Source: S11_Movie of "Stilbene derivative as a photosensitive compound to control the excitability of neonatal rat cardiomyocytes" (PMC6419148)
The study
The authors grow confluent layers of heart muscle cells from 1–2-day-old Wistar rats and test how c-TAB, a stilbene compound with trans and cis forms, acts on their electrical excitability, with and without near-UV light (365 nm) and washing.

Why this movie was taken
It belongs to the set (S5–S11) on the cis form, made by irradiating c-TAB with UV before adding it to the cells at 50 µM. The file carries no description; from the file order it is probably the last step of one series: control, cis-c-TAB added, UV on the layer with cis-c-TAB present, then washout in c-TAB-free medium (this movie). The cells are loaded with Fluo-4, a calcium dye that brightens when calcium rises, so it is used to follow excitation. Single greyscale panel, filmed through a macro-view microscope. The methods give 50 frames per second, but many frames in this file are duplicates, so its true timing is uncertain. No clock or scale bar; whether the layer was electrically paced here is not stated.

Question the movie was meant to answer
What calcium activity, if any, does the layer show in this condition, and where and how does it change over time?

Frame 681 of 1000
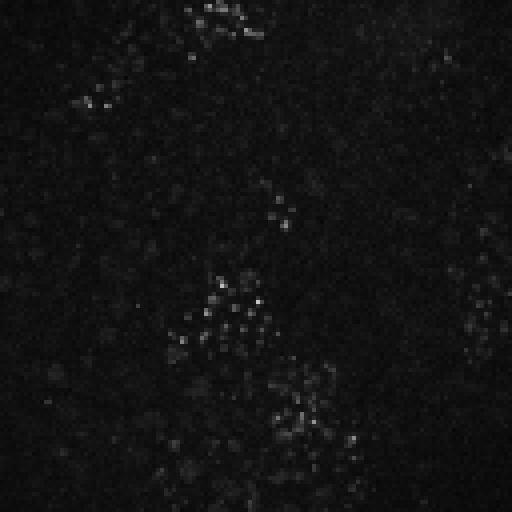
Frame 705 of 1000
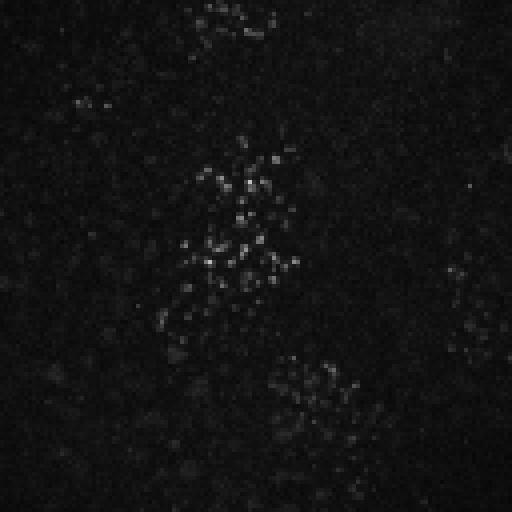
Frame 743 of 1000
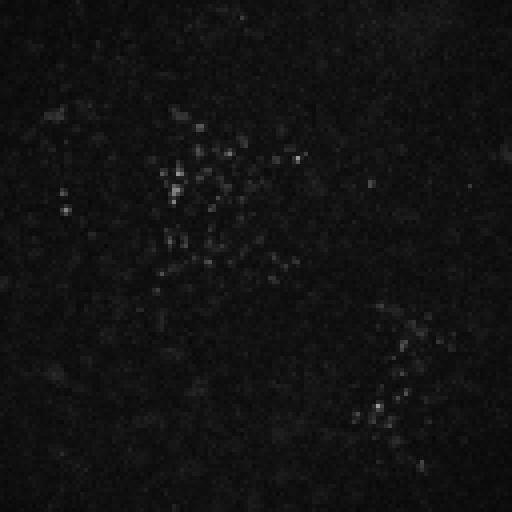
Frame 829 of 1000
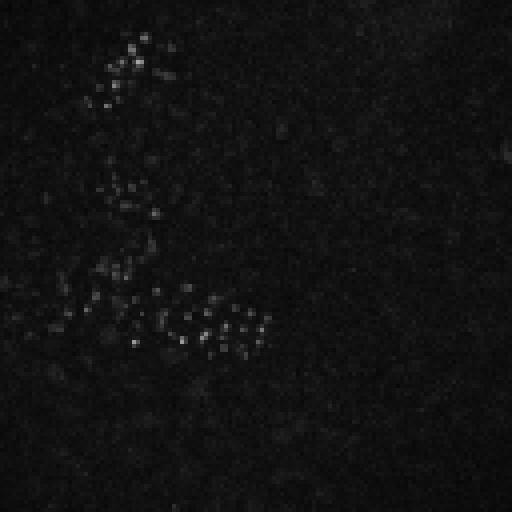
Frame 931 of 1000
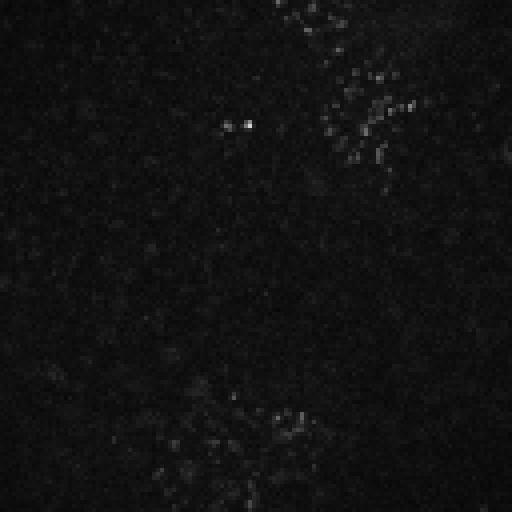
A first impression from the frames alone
The 829 band may be one turn of re-entry, closing a loop the notes left open. Seen: the dominant wave occupies the middle (705-713), turns to the outward flank while side-edge cells fire (742-743), and fills the upper outward group (770). It splits there. Dim cells below the flank light at 770 and spread at 799, and a band from them runs back into the middle (827-856). Part of the middle fires twice, about 110-175 frames apart, well under the 280-frame median. The order middle, flank, upper group and edge, lower edge, middle is what one turn around a ring with a slow limb would give. Gap: the edge between its upper and lower cells is not visibly bridged, and the lower edge cells light almost as early as the upper group. A shorter loop through the wave's lower flank, a new edge focus, or entry from outside therefore fits too. Excitable tissue that refires early after a slow detour is the classic setting for re-entry. That this happens here is inference.

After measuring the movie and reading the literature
Early second wave, but not the proposed loop
In a heart-cell layer recovering from a blocking drug, 20 of 20 measurable cells in one middle patch fired twice in quick succession, but the second wave is first seen in the lower-left corner and climbs from there, which does not fit the suggested circular path down the left edge.

What cannot be settled. The second wave first appears at the field border, so its source is unseen, and one strip of the left edge (y58-72) is too dim for its silence to count: 3 of 7 cells ever fire there later. This is one event in one movie.

What is there. After washout the layer fires in pieces. A first wave climbs through the middle (25 of 26 mid-patch cells, median frame 661), reaches the upper-left flank at about 740-760, and splits. Meanwhile dim cells at the lower left light: pooled signal from 735-740, single cells from 755. They send a band rightward into the middle. In the mid-patch 21 of 26 cells fire again, median 826, and all 20 with both times do so within 200 frames, median 170, against 268 for the movie. The first reader's sequence is real.

Why the proposed ring is not supported. A wave coming down the left edge should light the top of the lower group first. Instead 17 of 26 cells there fire in strict bottom-to-top order (rho -0.96), and upper and lower edge groups start together. The shortcut through the flank is silent when needed: 0 of 8 cells at 700-745, then 8 of 8 later, from below. On an angle-time plot the ring is two separate fronts, while control S8 gives a nearly continuous line after about frame 580, with one dim stretch.

What went against me. The upper edge shows no significant direction (5 of 15 cells, p=0.55). All three gap strips rise slightly above the quiet level at 725-733. The mean signal there is no larger than in control patches, but a faint downward link is not excluded, so I leave the ring about 8%.

Best reading. Two wavelets share a patchily recovered sheet (about 70%; source and cause inferred). Refiring after 170 frames needs no special mechanism, since control cells repeat every 166 frames (if frame rates match). A loop around the lower-left tissue keeps about 13%: 240 degrees of arc are visible, but 0 of 23 bottom-left cells fire when they should, against 19 of 23 one cycle earlier.

Literature. The paper reports only recovery, with one fragmented map (Fig. 4D; text; supplement). Broken wavelets and re-entry in such layers are known. What is left as new is a single example after cis-c-TAB washout. Since S8 nearly completes rotations before any drug, rotation here would not by itself implicate c-TAB or washout (inference).

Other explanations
Proposed ring, middle - flank - side edge - lower edge - middle (about 8%). For: order of places, early refiring, faint above-quiet signal in the edge strips at 725-733. Against: 17 of 26 lower cells fire bottom to top, simultaneous edge onsets, 0 of 8 cells at y72-84 fire beforehand.
Short loop through the first wave's lower flank (about 4%). For: the distance fits normal speed (inference). Against: 0 of 8 gap cells fire at 700-745, 8 of 8 fire later from below.
Different loop through the lower-left (about 13%). For: a continuous arc of about 240 degrees around (32,98); a phase singularity there for 216 frames. Against: 0 of 23 bottom-left cells fire at 675-745, though 19 of 23 do one cycle earlier, so the limb must lie outside the field; S7, with no rotation, gives singularities up to 144 frames; the lower cluster it would drive fires at its usual interval, about 266 v 274 frames, and earlier fired with no visible predecessor.
New focus at the corner: part of the best explanation, not separable from off-field entry.
Artefact (under 3%): local asynchronous onsets, no splice, no flash.

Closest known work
Nearest: PMC11351629 (opened): Fluo-4 mapping of neonatal rat heart-cell layers; low osmolality slows waves and gives spirals, then multiple wavelets with wave break and several sources. Same: cells, dye, fragmented waves in impaired tissue. Differs: osmotic stress, not washout of cis-c-TAB.
PMC4452796 (opened): spontaneous re-entry with slow stretches on glass, most activity ectopic. Same: both the claim and its rival are ordinary here. Differs: no drug.
PMC5119821 (opened): simulation of break-up and re-entry in poorly connected tissue. Differs: fibrosis model.
PMC4807758 (abstract only): AzoTAB suppresses activity in the same kind of culture.
Left as new: only that one such double firing occurs after cis-c-TAB washout, seen once.

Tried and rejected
Phase singularities as proof of rotation: S7 quiet noise gives tracks up to 144 frames.
Rotation around (32,52) at frames 60-500, despite a 440-frame singularity: separate arcs, left side missing.
Early refiring as a sign of re-entry by itself: S8 repeats every 166 frames (25-75% 162-176), if frame rates match.
Matching S8 to S11 cell by cell: best correlation 0.036.
S8 as a perfect positive control: its diagonal has a dim stretch near 90-130 degrees and covers only the part after about 580.
My own earlier claims, withdrawn: upward conduction along the whole edge, and a refiring burst unique to 800-849.

